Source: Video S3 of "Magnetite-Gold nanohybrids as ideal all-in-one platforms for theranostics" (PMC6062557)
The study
The authors make two-part particles, each a magnetite (Fe3O4) crystal grown on a gold seed and coated with a PEG-lipid polymer, and test them in cultured cells and in mice as carriers of dyes or drugs and as MRI contrast agents.

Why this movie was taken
It is part of the test of following carrier and cargo separately in a living animal. Particles carrying two dyes were injected into the tail vein of an anaesthetised mouse with a subcutaneous 4T1 breast tumour, exposed in a skin flap and filmed by confocal intravital microscopy. Red: Cy5, bound covalently to the gold, marks the particle. Green: Nile Red, held non-covalently in the polymer shell, stands in for a hydrophobic drug. Red and green together look yellow. Blue: neutrophils (Ly6G antibody). Single panel; stated rate 0.1 frame/s for 30 min; printed clock runs from about 6 s to 29 min 55 s (whether zero is the injection is not stated). Scale bar 20 µm.

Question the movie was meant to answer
Where do the particle and cargo signals appear in the tumour over half an hour, do they move, and are they seen together or apart?

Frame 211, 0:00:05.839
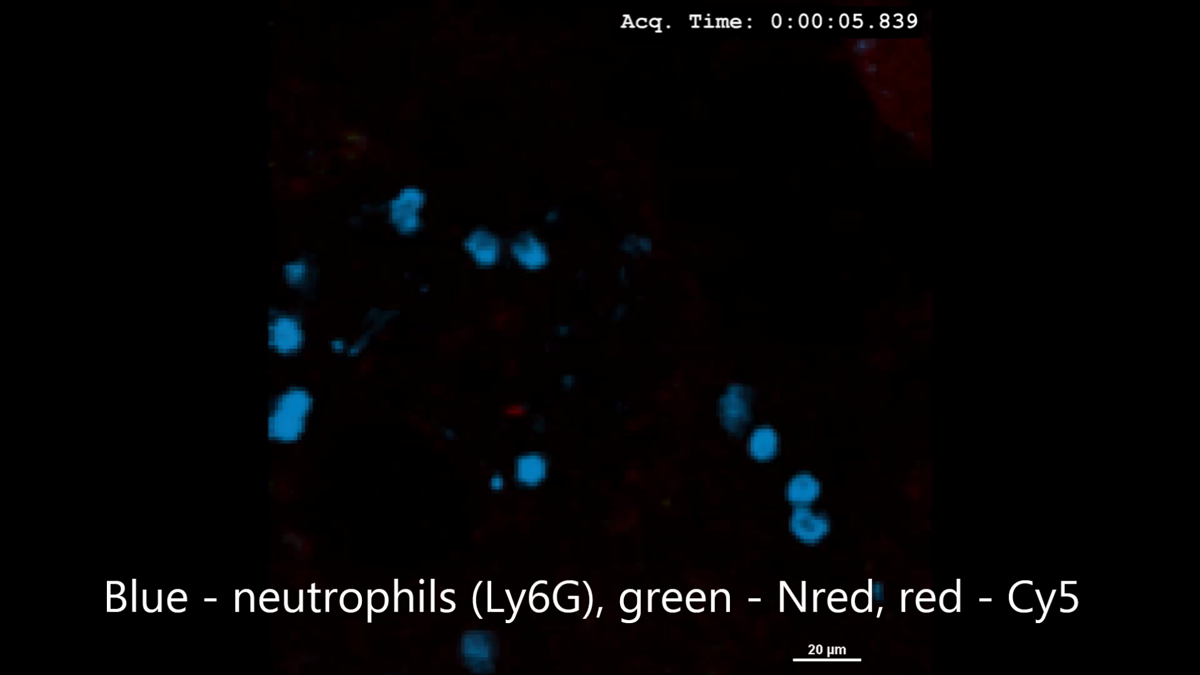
A 4T1 breast tumour recruits many neutrophils, and its blood vessels are irregular and, in many tumours, unevenly leaky. Intravenous particles first circulate in plasma; to reach tumour tissue they must cross the endothelium or be carried by cells, and leukocytes or macrophages may take them up. Here Cy5, covalently bound to gold, reports the carrier, while Nile Red is held in the lipid-polymer shell only by hydrophobic attraction and can partition into membranes, lipoproteins or lipid droplets. The experiment therefore asks whether cargo stays with carrier once both meet living tissue.

At this first time point the tissue holds about a dozen Ly6G-labelled neutrophils, roughly 10 µm across, some rounded and others lobed or indented. Four lie in a row, perhaps along a vessel or tissue track, though no vessel marker confirms this. Smaller Ly6G-positive specks and strands may be cell fragments, processes or out-of-plane cells; one compact dot lies about 10 µm from a solitary rounded neutrophil. Carrier signal is sparse. A sharply bounded area at one corner has diffuse signal in the Cy5 channel, which could be a vessel already holding particles or simply autofluorescent tissue, and one short Cy5 streak lies in the tissue without evident Nile Red. Only a few faint spots show in both channels, so little cargo is detectable yet, and no neutrophil is clearly loaded. One frame cannot show movement.

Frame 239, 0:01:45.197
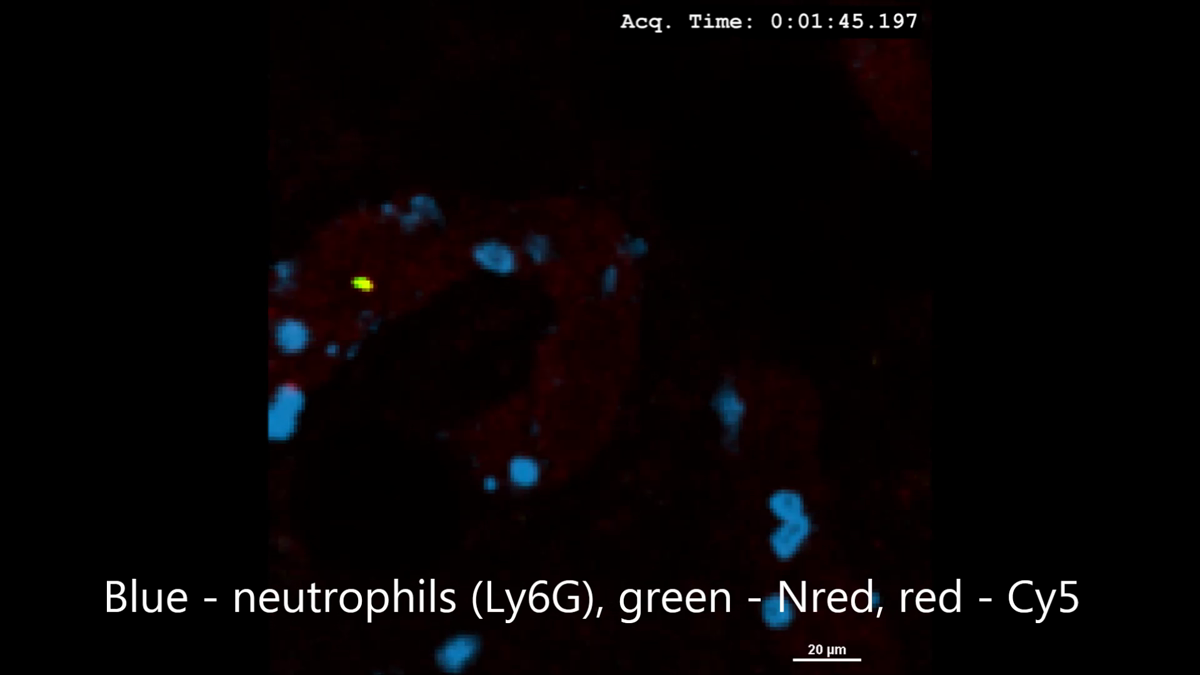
Particles carrying Cy5 reach the local blood vessels, probably as the injected dose arrives in the circulation. The lumens, no brighter than tissue at 1:21, are filling by 1:37, and by 1:45 diffuse carrier signal outlines a curved channel nearly 30 µm wide and, more faintly, a second channel around the neutrophil row. At 1:29, just before filling shows, the tissue slips briefly out of plane; handling of the animal during injection could do this, though breathing or muscle movement could too. The sharp edges suggest that most carrier is still in plasma, with no obvious leakage. The corner area had signal before this arrival and did not brighten, so autofluorescent tissue is the likelier reading there.

The lumens also explain the neutrophils: most stay within or along them, probably adhering to endothelium, while single cells in the row's vessel appear and vanish between frames, as flowing cells would.

Compact spots within the curved lumen carry Cy5 and Nile Red together at 1:37 and, more strongly, at 1:45, perhaps particle clusters or loaded cells or fragments. Diffuse Nile Red is not evident, which may reflect weak cargo signal rather than early release. A Cy5 fleck touches one neutrophil, but uptake is unproven.

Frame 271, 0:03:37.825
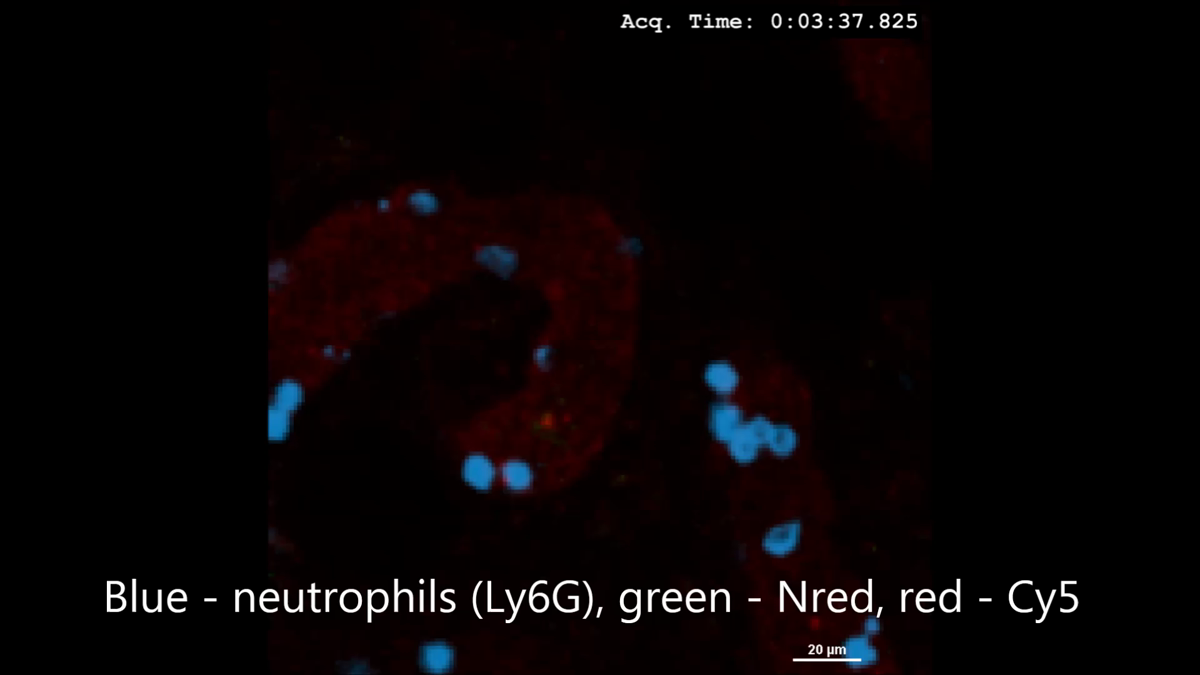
The tumour vessels keep their carrier while the circulating dose mixes in: Cy5 becomes moderately stronger in the curved lumen, yet its edges stay sharp and the surrounding tissue stays dark, so no bulk leakage is visible.

Brighter Cy5 specks appear at different intravascular sites and are gone from each within tens of seconds, as expected for clusters, or cells carrying particles, passing in the blood. The strong dual-dye spot had also left by 2:05, so it was not a lasting deposit. Most later specks show Cy5 without evident Nile Red. By 3:37 a loose, cell-sized group of faint Cy5 and Nile Red points lies in the curved lumen, perhaps a Ly6G-negative cell carrying particles.

Neutrophils divide into stayers, which keep their places at the wall and are probably adherent, and visitors that pause briefly. Three cells gather at the inner bend by 2:42, but only one remains at 3:02. At 3:37 about five cluster in the second vessel, probably captured by endothelium or by each other. None is clearly loaded.

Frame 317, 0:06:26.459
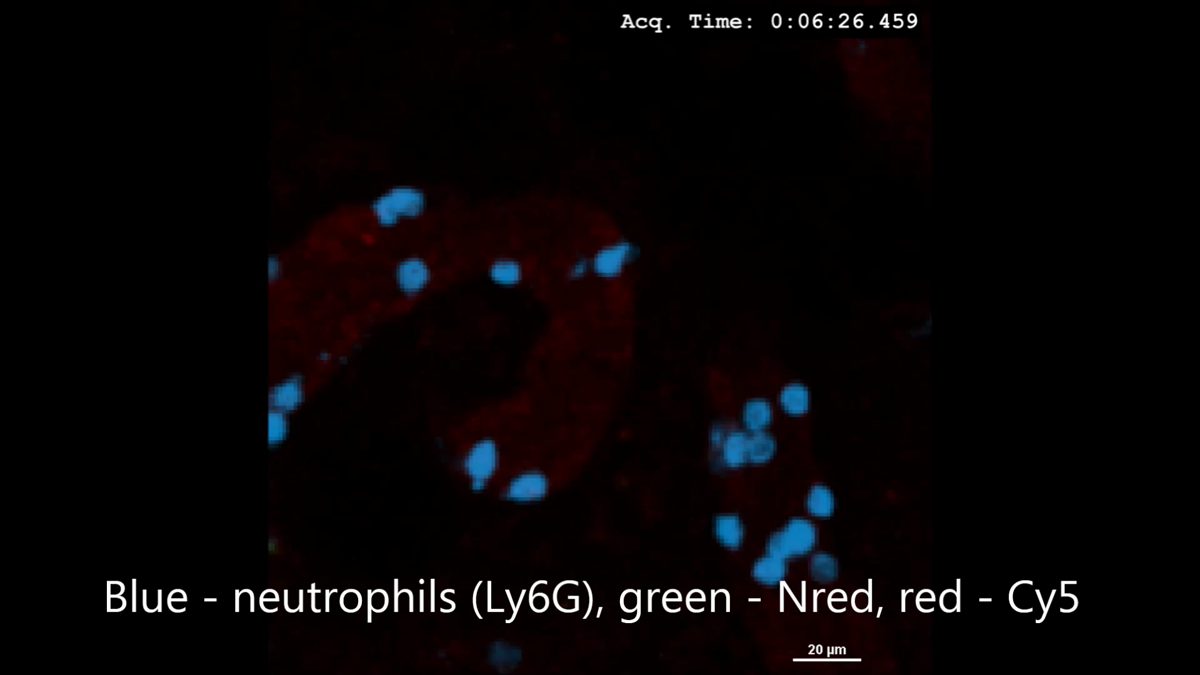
The tumour endothelium keeps catching neutrophils from the blood, but many are held only briefly. In the second vessel a crowd at 4:05 shrinks to a few cells by 4:29, then rebuilds to about ten by 6:26. Such rapid turnover suggests weak, reversible tethering or rolling, perhaps with changing flow. In the curved vessel the inner-bend cell holds its place throughout, and another gathers at the outer bend. The pair at the lower end changes from round to elongated while shifting only a few micrometres, which fits firm adhesion followed by spreading or early crawling. No exit into tissue is visible.

Several bright specks between 4:05 and 5:26 carry Cy5 and Nile Red together, correcting my impression that later specks mostly lack cargo. Each soon leaves its site, and the loose dual-dye group has gone by 4:05, so these are probably circulating clusters or carrying cells. Other specks show Cy5 alone, from cargo loss or weak Nile Red signal. Lumenal Cy5 ends slightly dimmer but still sharply confined.

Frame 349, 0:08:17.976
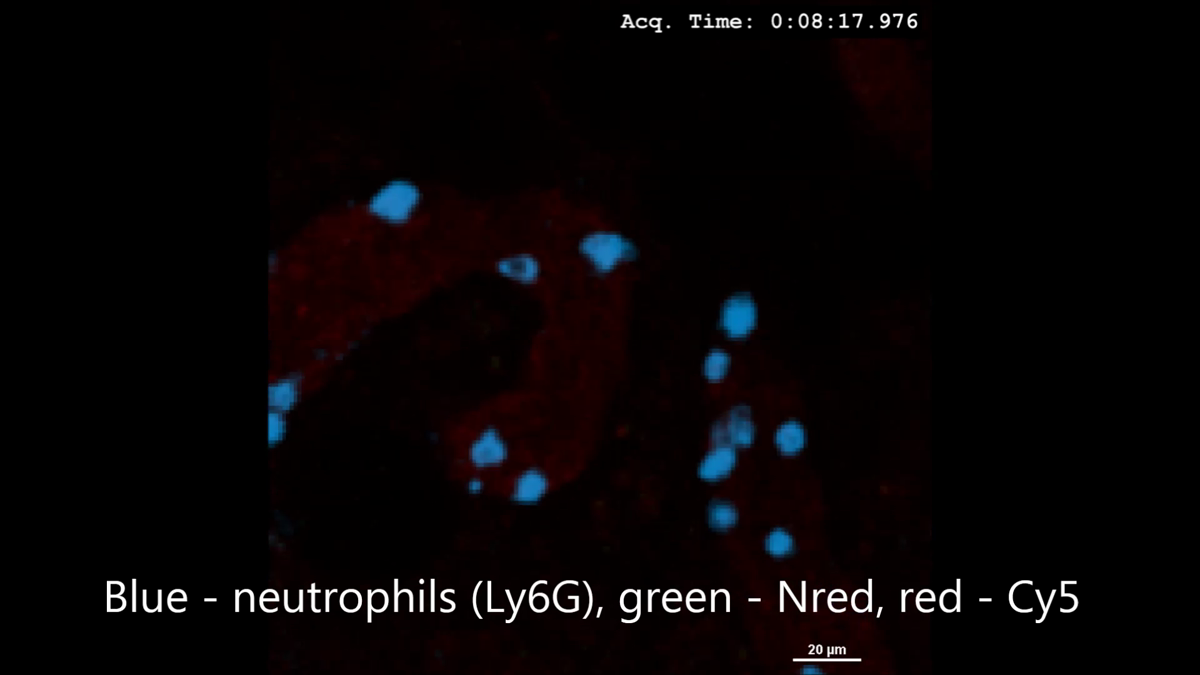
The tumour vessels hold neutrophils with very different grips. In the second vessel the count falls from about ten to four or five by 7:10, partly recovers, drops again at 8:06 and is back near eight at 8:17. A clump on one wall and a single cell farther along nevertheless keep their places, so my picture of general rapid turnover there was too simple: some cells are firmly arrested while others pass or tether briefly around them.

At the lower end of the curved vessel, one neutrophil draws its body clear of a Ly6G-positive dot. That dot has marked this stretch of wall since the first frame, before the cell settled over it, so this cell did not shed it; it is more likely an older fragment stuck to the endothelium.

Particle clusters also meet the wall. A Cy5-only spot lies between the inner-bend and outer-bend neutrophils at 7:02, 7:10, 7:14 and 7:30, within about 1 µm of the same place at 7:10 and 7:14, so a cluster may be slowed there for seconds. At 7:46 a spot with both dyes overlaps the outer-bend neutrophil; by 7:50 a similar one lies about 10 µm farther along the wall, which suggests brief contact and slow transport rather than uptake. Lumenal carrier dims by about a fifth, but the corner area outside the filled vessels dims as much, so bleaching or focus is enough to explain it.

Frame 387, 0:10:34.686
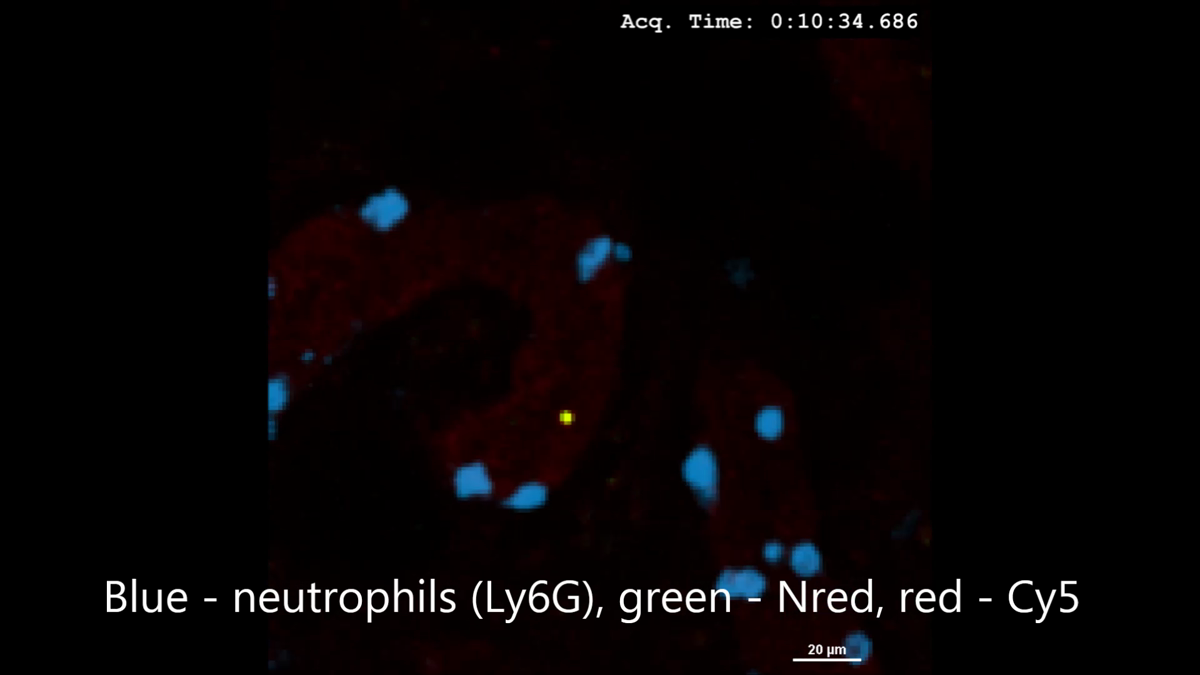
The tumour endothelium keeps renewing its neutrophil population, and even long-held cells can leave. The inner-bend neutrophil fades from 8:42, is reduced to small Ly6G pieces by 10:14 and is gone at 10:34, probably by detaching or slipping out of focus. In the second vessel one wall cell holds on while its neighbours change. At 10:14 a short string of cells touches it, perhaps neutrophils captured by an arrested one, but the string has gone 20 s later and the anchor has become teardrop-shaped, as under flow or during crawling. At the curved vessel's lower end, one neutrophil flattens along the wall, and its partner, joined by another cell at 9:46, lies over the old wall dot by 10:34.

Clusters are frequent in the blood. A Cy5 streak about 20 µm long passes the anchor at 8:34, perhaps one cluster smeared by its own movement, and at 8:54 four compact spots lie in the curved lumen together, one of them with Nile Red. Cy5 appears again beside the inner-bend site at 9:38 and 10:22, and a bright dual-dye spot, absent at 10:14, shines in the lumen at 10:34: cargo still travels with carrier.

Diffuse carrier remains lumenal. One faint Cy5 speck between the vessels stays put and is now about five times as strong, relative to its surroundings, as before the particles came. Retained carrier would do this, but a slow change of focus over autofluorescent tissue could too, so leakage is not shown.

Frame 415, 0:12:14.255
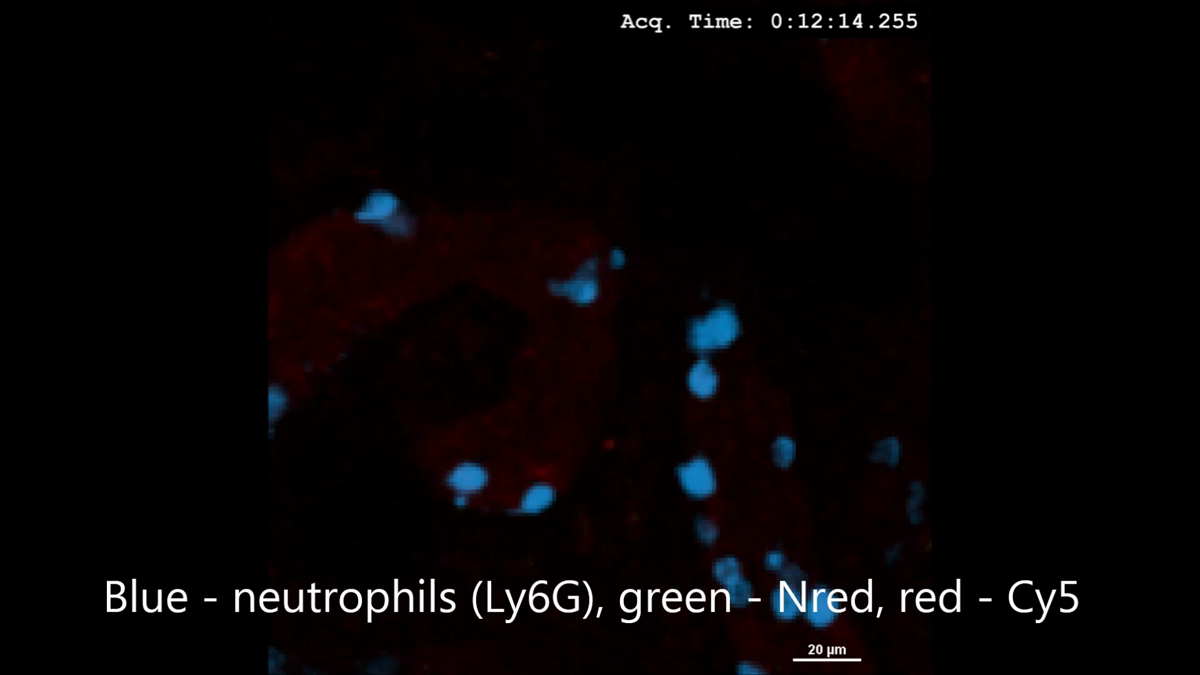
Neutrophils are now accumulating along one wall of the second vessel, with some places held and others briefly used. A cell arrests ahead of the long-held anchor at 10:58 and stays. A fainter one appears beyond it by 11:26, and by 12:14 a brighter pair sits there. Arrested cells may slow or catch newcomers, or this wall may be especially adhesive. Companions nearer the lumen centre come and go.

The outer-bend neutrophil probably crawls: after allowing for tissue drift, its body moves 7–8 µm along the vessel and ends with a thin extension across the lumen. As it moves it uncovers a Ly6G-positive dot at the wall. A fainter Ly6G speck lay at this place before the cell arrived, so the dot is not good evidence that the cell shed its rear. The cell shows movement without exit.

Dual-dye specks at 10:58, 11:54 and 12:02, and a Cy5-only one at 11:10, are each transient in the lumens. The small Cy5 speck between the vessels, however, keeps its place in the tissue and brightens further. It could be carrier held in tissue, in a perivascular cell or in an unseen capillary. A faint Cy5 patch beside a lower-end neutrophil does not establish uptake.

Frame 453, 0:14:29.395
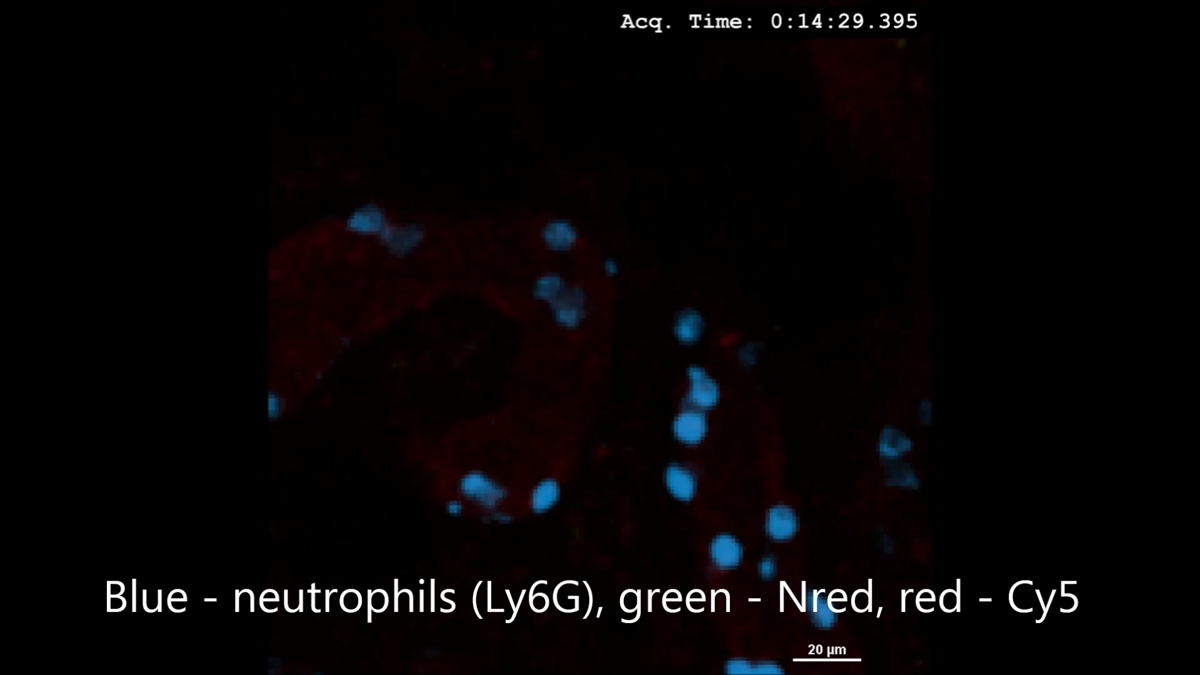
The tumour endothelium still holds a few neutrophils firmly while others pass by or tether briefly. In the second vessel the long-held anchor and the cell ahead of it stay throughout. The brighter pair beyond them has gone by 13:05, and that site is then refilled only intermittently, so my earlier reading of steady accumulation was too strong. The cell ahead has two short prongs at 13:05 and 13:17, probably protrusions of an adherent cell. Newcomers press against the anchor again and again, in a large clump at 12:49 and as single cells at 13:25, 13:41 and 13:45, yet each has gone within a view or two.

At the curved vessel's lower end, the flattened neutrophil becomes compact and Ly6G-positive specks remain along the wall where its tail lay, suggesting rear retraction with tethers or shed membrane. The outer-bend cell stays attached but dims, perhaps tilting out of focus.

A compact spot with both dyes touches a lower-end neutrophil at 12:41 and is gone by 12:49; Cy5 beside it at 13:45 is equally brief. A loose group of Cy5 points lies in the second lumen, partly over a passing neutrophil, at 13:09 and is gone by 13:17. Contact between clusters and neutrophils therefore occurs, but uptake remains unproven. Diffuse carrier remains lumenal, with no spreading leak, and the interstitial Cy5 speck persists, shifting only with the tissue, which favours retained material over passing blood.

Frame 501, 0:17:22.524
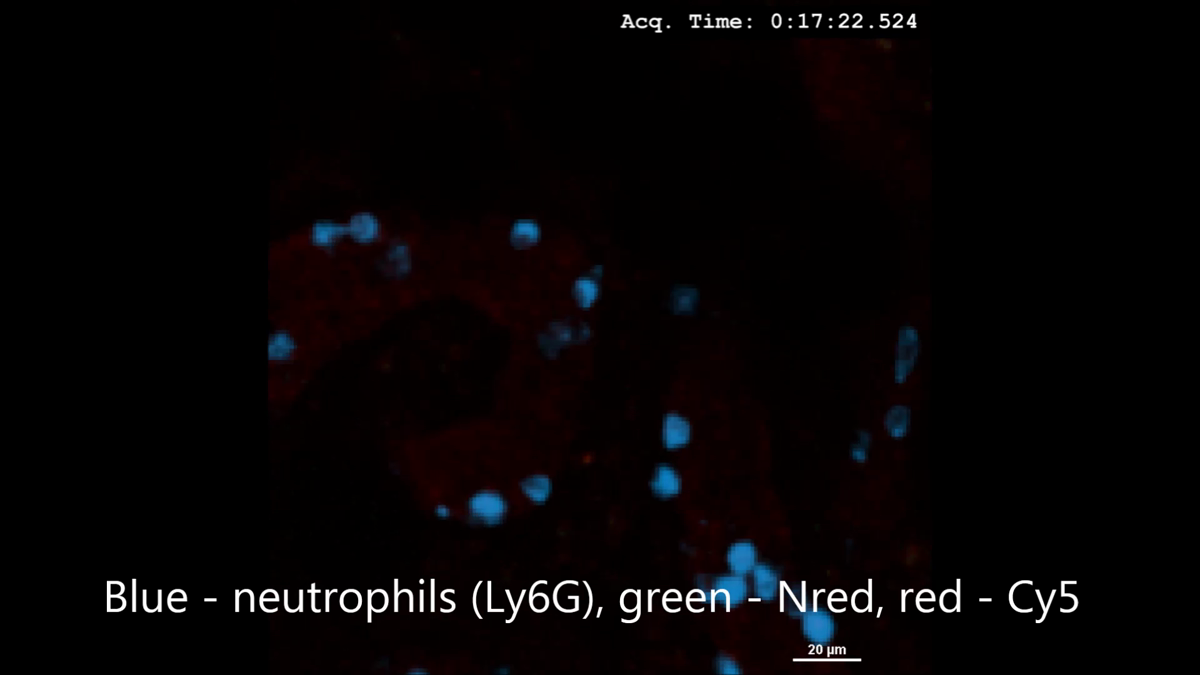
Neutrophils keep exchanging places on the tumour endothelium, though one wall cell in the second vessel has held throughout. Near it, a tapered neighbour stays until 16:54 and is gone by 17:22, while a cell that arrived between the two by 15:54 remains, so firm arrest is common but not permanent. At the outer bend, a newcomer arrives by 14:37 over the Ly6G-positive dot and moves about 5 µm along the wall in two minutes, still joined to the dot by a narrow tail. This pace suits crawling, with the old dot acting as, or merely lying at, its rear; it does not leave the vessel.

Carrier remains lumenal but faint. A bright Cy5 spot with some Nile Red near upper-wall neutrophils at 15:54, and a Cy5 streak in the second vessel at 16:26, each vanish by the next view, favouring transport in blood over uptake.

The interstitial speck, detectable for more than ten minutes, appears in both channels at several times, so my Cy5-only description was too narrow. It has strengthened while the lumens dimmed, so bleaching cannot explain its course. Cargo may be retained with carrier there, but autofluorescent tissue drifting into focus would also give both signals.

